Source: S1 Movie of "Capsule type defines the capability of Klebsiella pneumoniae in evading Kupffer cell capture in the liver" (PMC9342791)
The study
The authors infect mice through the bloodstream with K. pneumoniae strains that differ in their polysaccharide capsule, and ask how capsule type affects what the liver, including its resident macrophages (Kupffer cells, KCs), does with the bacteria.

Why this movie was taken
Intravital confocal microscopy of the liver in living CD1 mice, about 10 min after intravenous injection of 5 × 10^7 CFU. Three side-by-side panels show derivatives of strain ATCC43816: left, Δcps (no capsule); middle, K2 capsule (labelled HV, high-virulence); right, K2 strain carrying the K23 capsule genes (labelled LV, low-virulence). Green: FITC-labelled bacteria (Kpn). Red: KCs (anti-F4/80). Cyan: liver sinusoidal endothelial cells (LSEC, anti-CD31), which outline the vessels. Each panel has its own clock, from 0 to about 58–61 s; the methods give about 2 s between images. Scale bar 10 µm.

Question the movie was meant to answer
How do bacteria with no capsule or with different capsules behave in the liver sinusoids, and what contact, if any, do they have with KCs or the vessel walls?

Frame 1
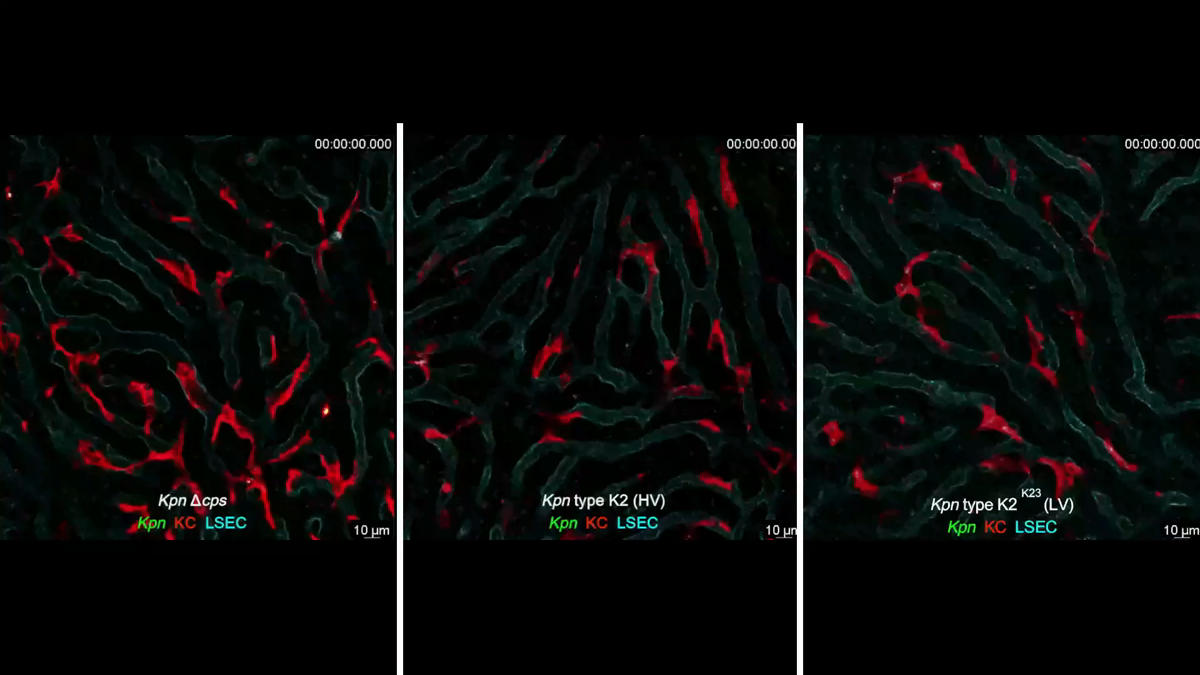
The liver sinusoids are filtering blood through a branching capillary network, outlined here by CD31 on their endothelial cells; the dark areas between them are plates of unlabelled hepatocytes. F4/80-labelled Kupffer cells sit inside these vessels, stretched along the walls and reaching processes across the lumen and branch points, so that passing blood brushes against them. From other work, slow sinusoidal flow and Kupffer cell receptors, including complement receptors, scavenger receptors and lectins, let these macrophages pull bacteria from the blood within minutes. A capsule can hide the surface structures they recognise, though some capsule types may themselves be recognised. Comparing no capsule, K2 and K23 in one strain background asks whether capsule chemistry decides if a bacterium is held by a Kupffer cell, sticks to endothelium or flows past.

At time zero, all three livers have open, continuous sinusoids and well-spread Kupffer cells, and I see no clear FITC-labelled bacteria free in the lumen or lined up on the walls. In the Δcps liver, a few bright specks lie on or beside Kupffer cells; they could be bacteria already held, or autofluorescence or label aggregates. Bacteria could be scarce because few have reached this field or because many were cleared earlier; one frame cannot tell.

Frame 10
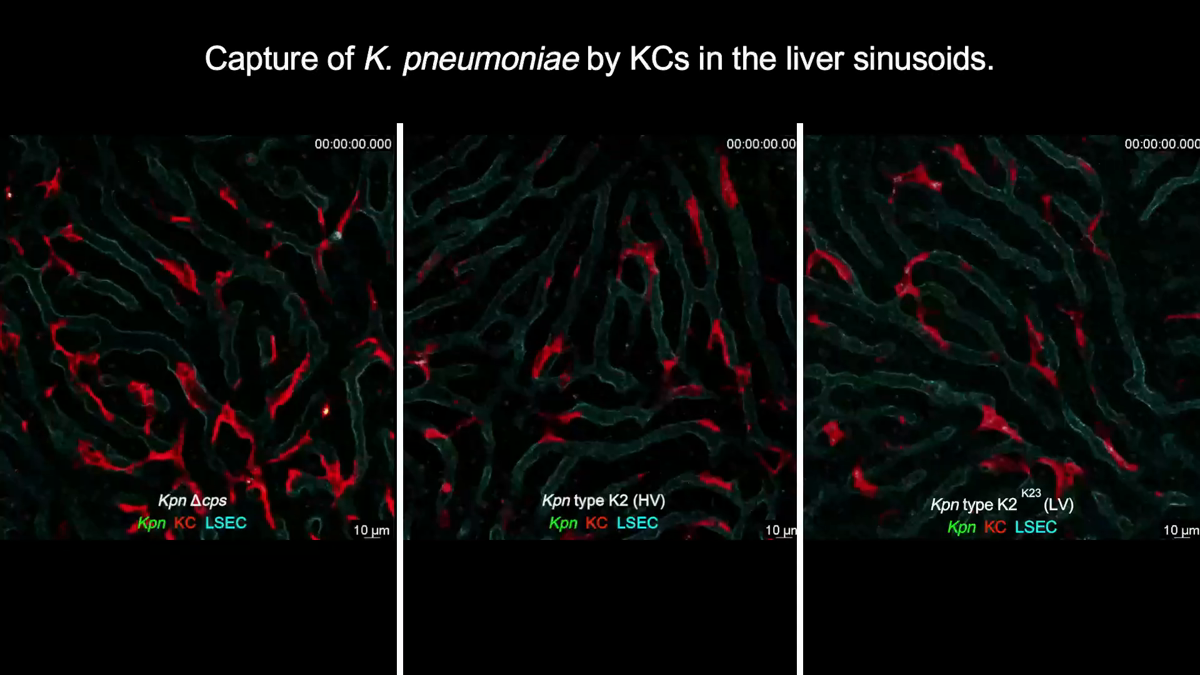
The three livers have not changed, because all three clocks still read zero: this is the same instant held on screen, so the stillness of the Kupffer cells and sinusoids says nothing yet about flow, bacterial movement or macrophage behaviour. The specks on or beside Kupffer cells in the Δcps liver also remain unresolved.

The added title says that Kupffer cells capture the bacteria, but that is the authors' reading and does not say which capsule types it applies to. Capture would appear as a FITC-labelled bacterium arriving in the lumen, stopping against an F4/80-positive cell and staying there over successive images. Freely circulating bacteria would probably cross a field this size between images taken about 2 s apart, so they may show up as single-frame flashes. Bacteria held on CD31-lined wall away from any Kupffer cell would point to endothelial binding instead.

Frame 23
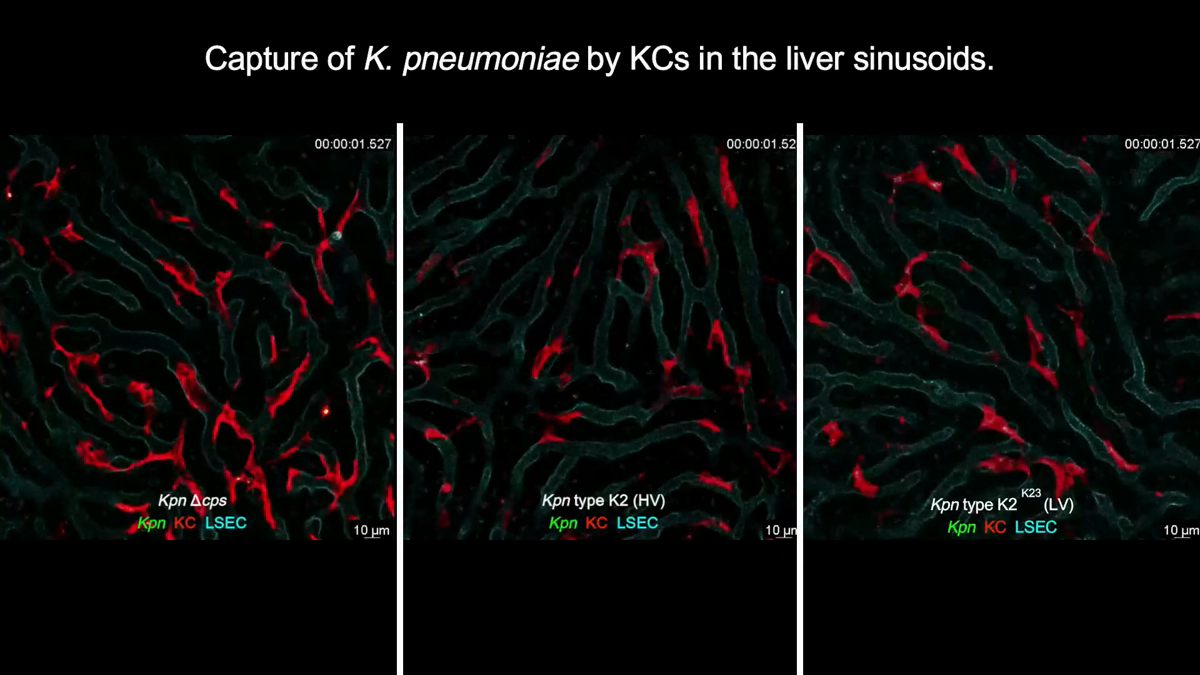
The Kupffer cells hold their positions and shapes over this first 1.5 s in all three livers, as expected for macrophages anchored to the sinusoid wall, whose processes usually remodel over minutes. In the Δcps liver, the bright specks on or beside Kupffer cells stay with those cells through successive images. They are therefore not drifting in the blood, but already-captured bacteria and autofluorescent or aggregated material would both stay put like this.

I see no bacterium clearly arrive and stop on a Kupffer cell or on CD31-lined endothelium. In the K2 liver, two tiny specks near opposite edges of the field are visible only at the latest time point. They could be bacteria passing in the blood or just noise, and one sighting cannot decide.

The clocks advance about 0.76 s per image, so my earlier 2 s spacing was too long; fast-flowing bacteria could still be missed between images, but slow or rolling ones should be followable.

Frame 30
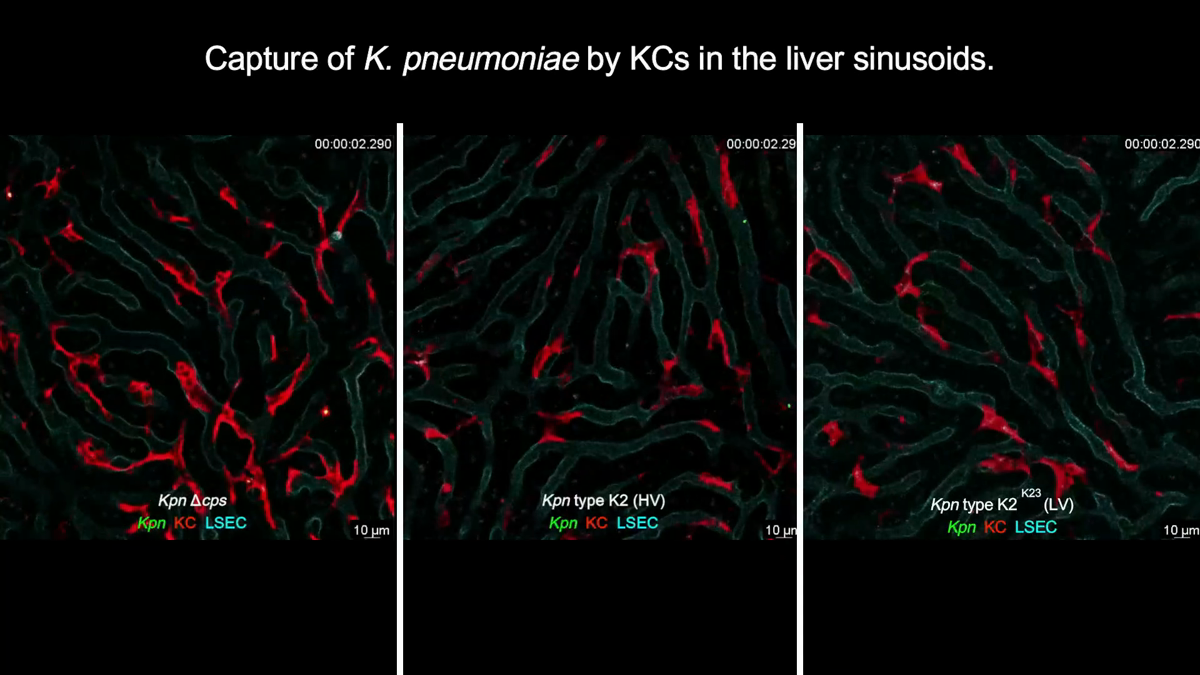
In the K2 liver, encapsulated bacteria are probably still circulating: two small, FITC-bright specks now appear along or beside sinusoids, apart from any Kupffer cell body, and the two specks seen in the previous image are gone from their places. Turnover within 0.76 s fits bacteria carried by blood. From other work, red cells in rat sinusoids average about 390 µm/s (PMC1550823), enough to carry a bacterium clear across this field between images, so I cannot tell whether either speck is an earlier one further along. These sightings make noise a less likely explanation for the first specks, but each new one still needs following to show whether it moves on or sticks.

In the Δcps liver, the specks on or beside Kupffer cells remain fixed, and I see no new bacterium in the lumen. The K23 liver also shows no clear bacterium. The Kupffer cells keep their shapes in all three livers, and no capture is visible yet.

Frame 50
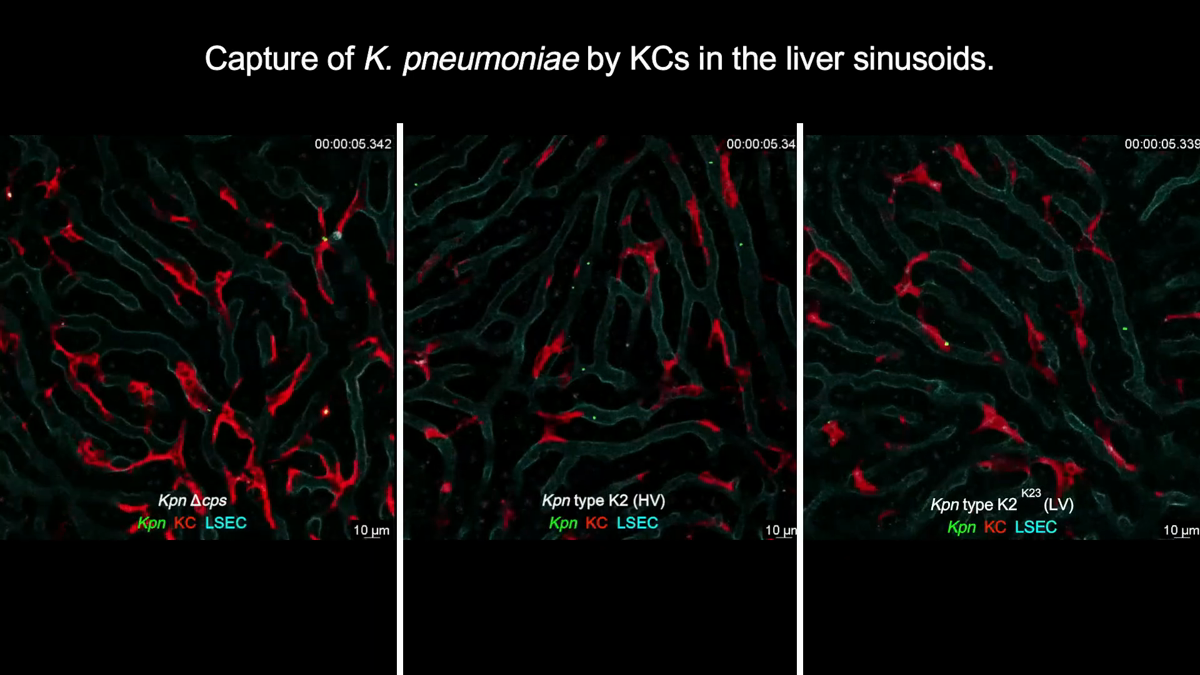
K2 bacteria are now clearly circulating. In every successive image the sinusoids of that liver carry several FITC-labelled specks at new positions, now about half a dozen spread along different vessels, and I see none stay on a Kupffer cell or on endothelium. This repeated turnover inside vessels rules out noise for most of them and suggests that K2 bacteria pass Kupffer cells without firm binding, probably because the capsule masks surface ligands.

Bacteria are also reaching the other two livers, though fewer are visible. In the Δcps liver, one appears at 4.6 s and is gone by 5.3 s, when FITC signal newly overlaps a Kupffer cell elsewhere. In the K23 liver, a bacterium touches a small F4/80-positive piece at 4.6 s; at 5.3 s that piece is empty and a bacterium sits on the end of the next Kupffer cell, about 30 µm along the same sinusoid. This could be one bacterium released and carried on, or two separate contacts. Another K23 bacterium lies in a sinusoid away from any Kupffer cell. These may be the first captures, but the signals must persist to distinguish binding from passing contact.

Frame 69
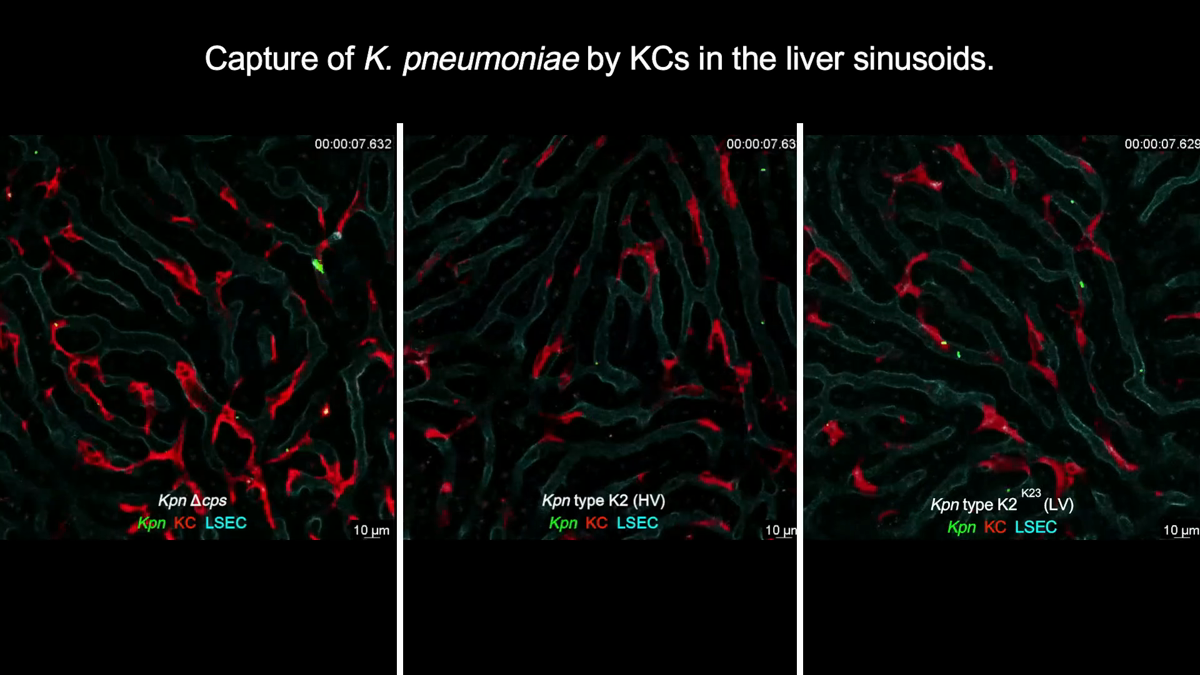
Kupffer cells in the Δcps and K23 livers now appear to be holding bacteria. In the K23 liver, the FITC signal on an F4/80-positive stretch stays put from 5.3 to 7.6 s while other bacteria change position, so binding is now likelier than passing contact. In the Δcps liver, a speck on a Kupffer cell process appears at 6.1 s and persists, and another reaches a Kupffer cell tip at 7.6 s. However, the Δcps contact noted at 5.3 s is gone, so it was transient.

A much larger FITC-bright body appears beside a Δcps Kupffer cell at 6.1 s and creeps along it, slowing with each image. It is too large for one bacterium; probably it is a clump, or a leukocyte or platelet aggregate carrying bacteria, dragged by flow against adhesion.

K2 bacteria still turn over within the sinusoids, with no clear new arrest on Kupffer cells or endothelium, consistent with weak recognition of that capsule.

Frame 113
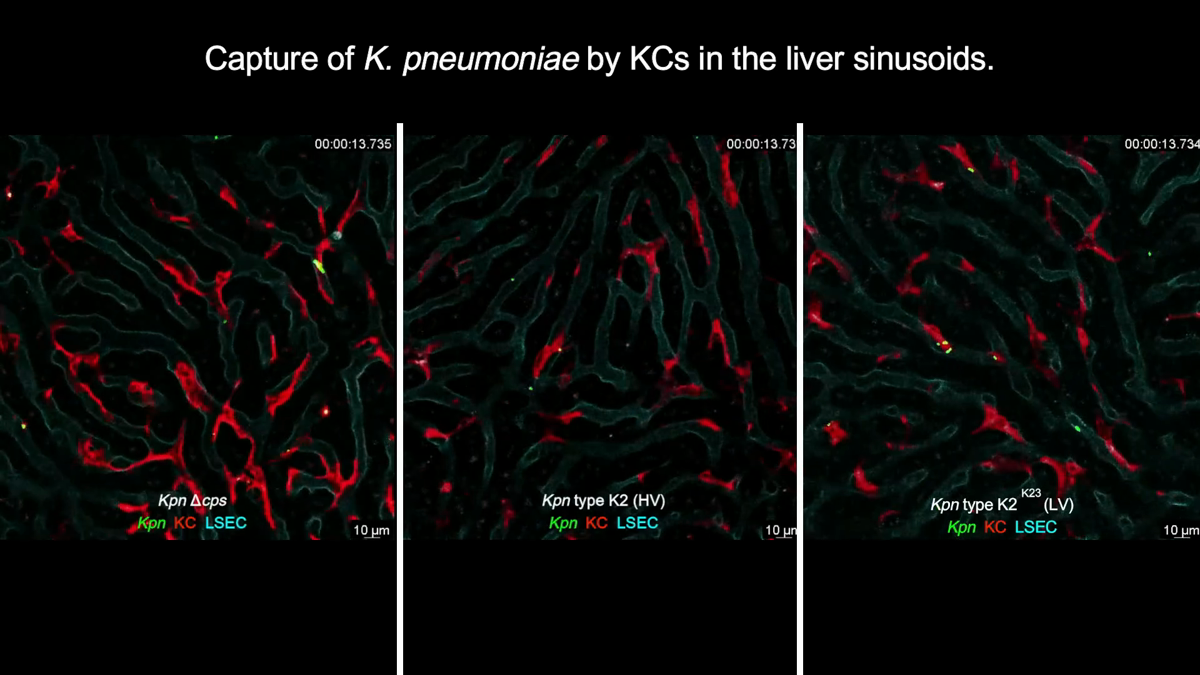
Kupffer cells in the Δcps and K23 livers are now accumulating bacteria that stay bound against flow. In the K23 liver, the Kupffer cell that held one bacterium now carries a small cluster, and FITC signals that appear on three other F4/80-positive sites by 10.7 s are still there at 13.7 s. Other K23 bacteria remain free in the lumen, so capture is probably limited by which bacteria touch a macrophage.

In the Δcps liver, bacteria appear by 9.9 s at two more F4/80-positive sites and persist or return in place. The large FITC-bright body, about 11 by 4 µm, has not moved along its Kupffer cell since 7.6 s, so adhesion now withstands drag. The signal at a Kupffer cell tip at 7.6 s comes back in the same place at about 11 s when F4/80 there brightens again, so it was probably bound and out of focus rather than lost.

K2 bacteria mostly keep turning over, but a small signal has kept its place at one Kupffer cell edge since about 8.4 s, with F4/80 beneath it. It is less purely FITC than the free bacteria, so it is only probably a retained K2 bacterium. These seconds-long arrests show binding, not yet engulfment.

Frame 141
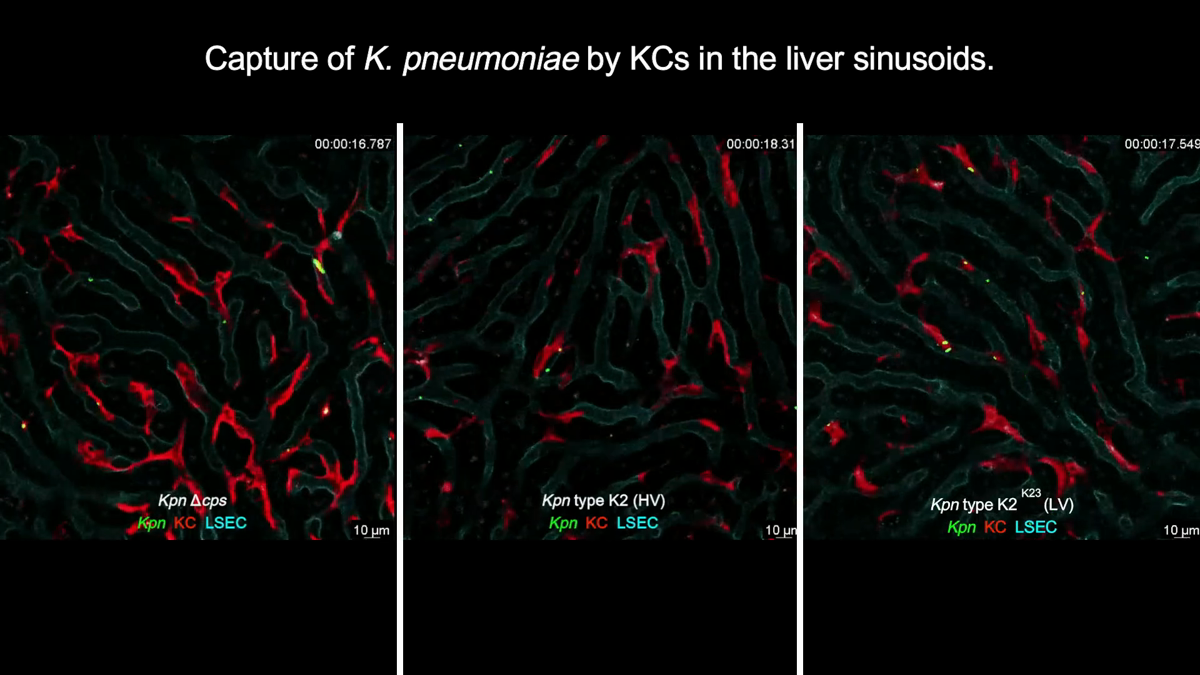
Kupffer cells in the Δcps and K23 livers keep their bound bacteria against flow. The K23 cluster and the FITC signals on other Kupffer cells have not moved, while a bright bacterium in the lumen has gone. New contacts also lie on two more F4/80-positive processes, too recent to count as captured.

In the Δcps liver, the large FITC-bright body remains arrested. Signal at one end of a Kupffer cell is back at 14.5–15.3 s in the place it held at 7.6 and about 11 s, then goes as that end dims; a signal at another Kupffer cell tip likewise fades and returns with the F4/80 beside it. Bound bacteria carried through the focal plane explain this better than repeated release and capture. A speck farther along the first cell may be a separate bacterium.

K2 bacteria still turn over in the sinusoids, but the signal at a Kupffer cell edge is still there about 10 s after it first appeared. A second K2 bacterium has kept its place beside the same cell, against the sinusoid wall, since 14.5 s, nearly 4 s in all. Some K2 retention is therefore likely, so escape is not absolute.

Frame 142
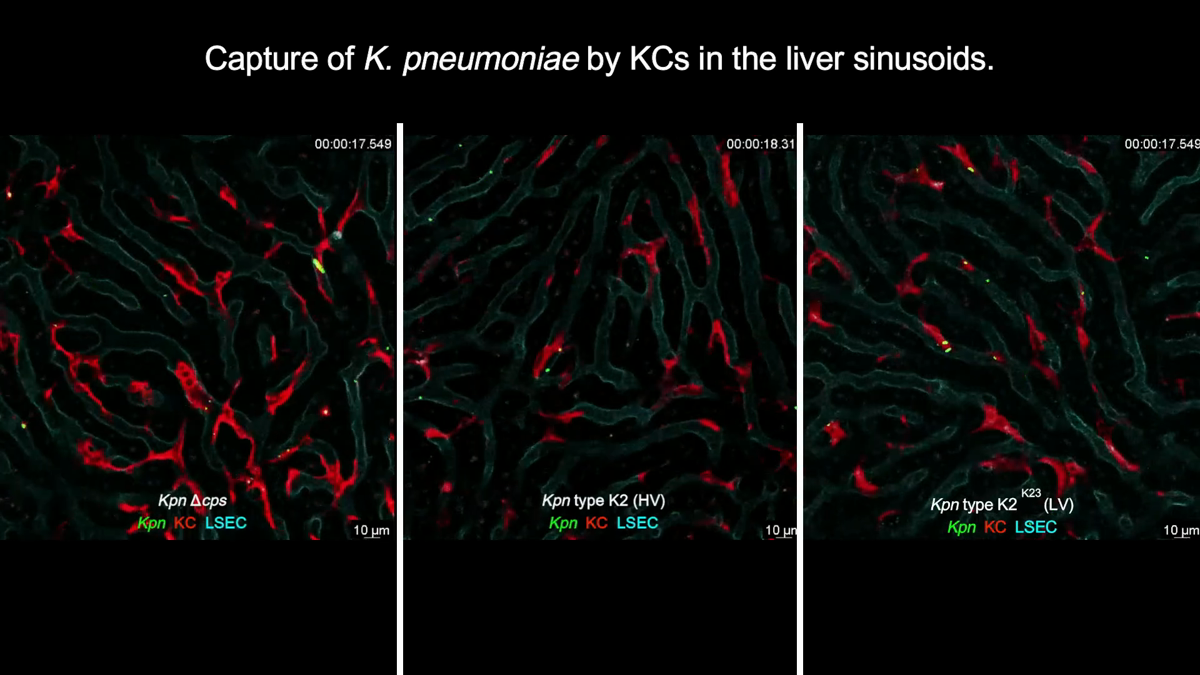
Δcps bacteria keep reaching Kupffer cells, but much of this 0.76 s change probably comes from the liver moving. Many Kupffer cell outlines and sinusoid walls change together, too fast and too widely for macrophage remodelling, as expected if breathing or pulse shifts the tissue through the focal plane. The dark round gaps now seen in one Kupffer cell are therefore probably its nucleus or other unlabelled space brought into view, not new phagosomes.

The large FITC-bright body stays with its Kupffer cell through this shift, which supports firm attachment. Two specks now lie at the end of another Kupffer cell, and a second sits beside the one already on a nearby process; either could be new contacts or bound bacteria coming into focus. Signal at one Kupffer cell tip has gone together with the F4/80 around it, while signal at another tip has returned with its F4/80, so both bacteria are probably still bound. One lumen bacterium has disappeared, and another is visible elsewhere.

The K2 and K23 clocks have not advanced, so those livers add nothing here.

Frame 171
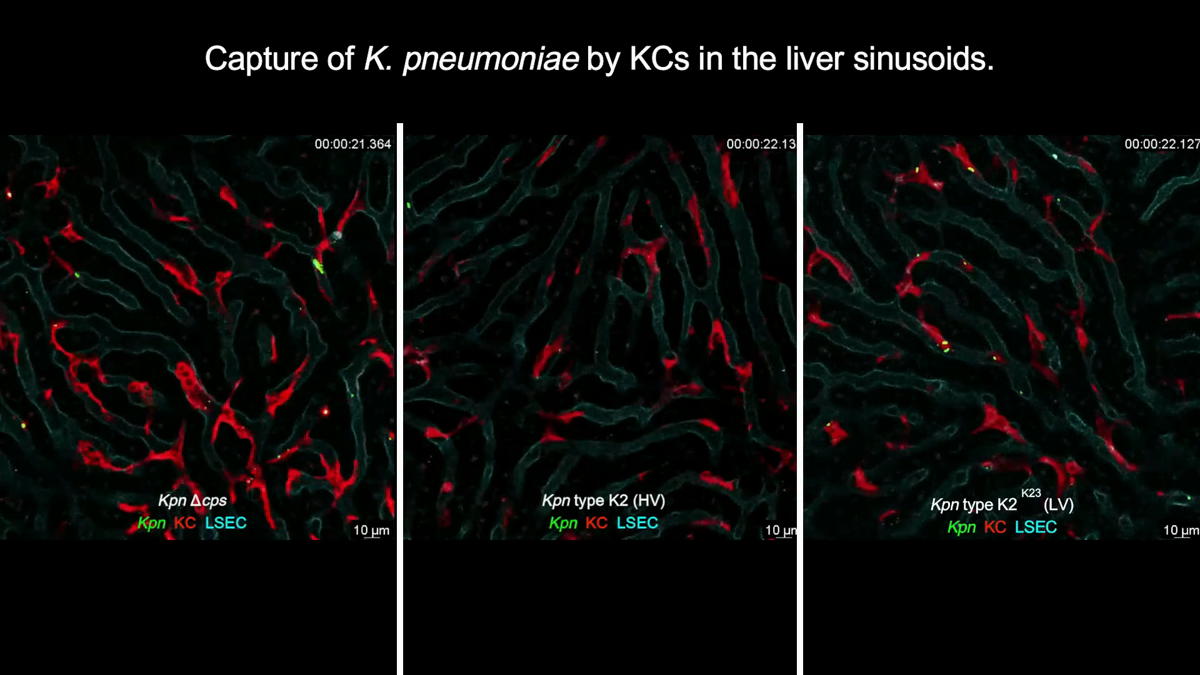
Kupffer cells in the K23 and Δcps livers go on holding bacteria against flow, while K2 retention stays rare and partly brief. In the K23 liver, the small cluster and the FITC signals on other Kupffer cells keep their places, and brighter signal now overlaps one more Kupffer cell, probably a recent contact. Other K23 bacteria still turn over in the sinusoids.

In the Δcps liver, a bacterium appears at the tip of a Kupffer cell process at 18.3 s, fades by about 20 s, then is back in the same place at 21.4 s. The process seems to dim and return with it, so one tethered bacterium moving through focus is likelier than repeated release and recapture. The dark gaps in the other Kupffer cell also come and go, supporting tissue motion. The large body stays arrested.

The K2 bacterium beside a Kupffer cell stays until 19.1 s, 4.6 s after it arrived, and is gone at 19.8 s with no trace, so it was probably released. The signal at that cell's edge only dims, as the F4/80 there dims, so it may still be bound. Other K2 bacteria have changed position.

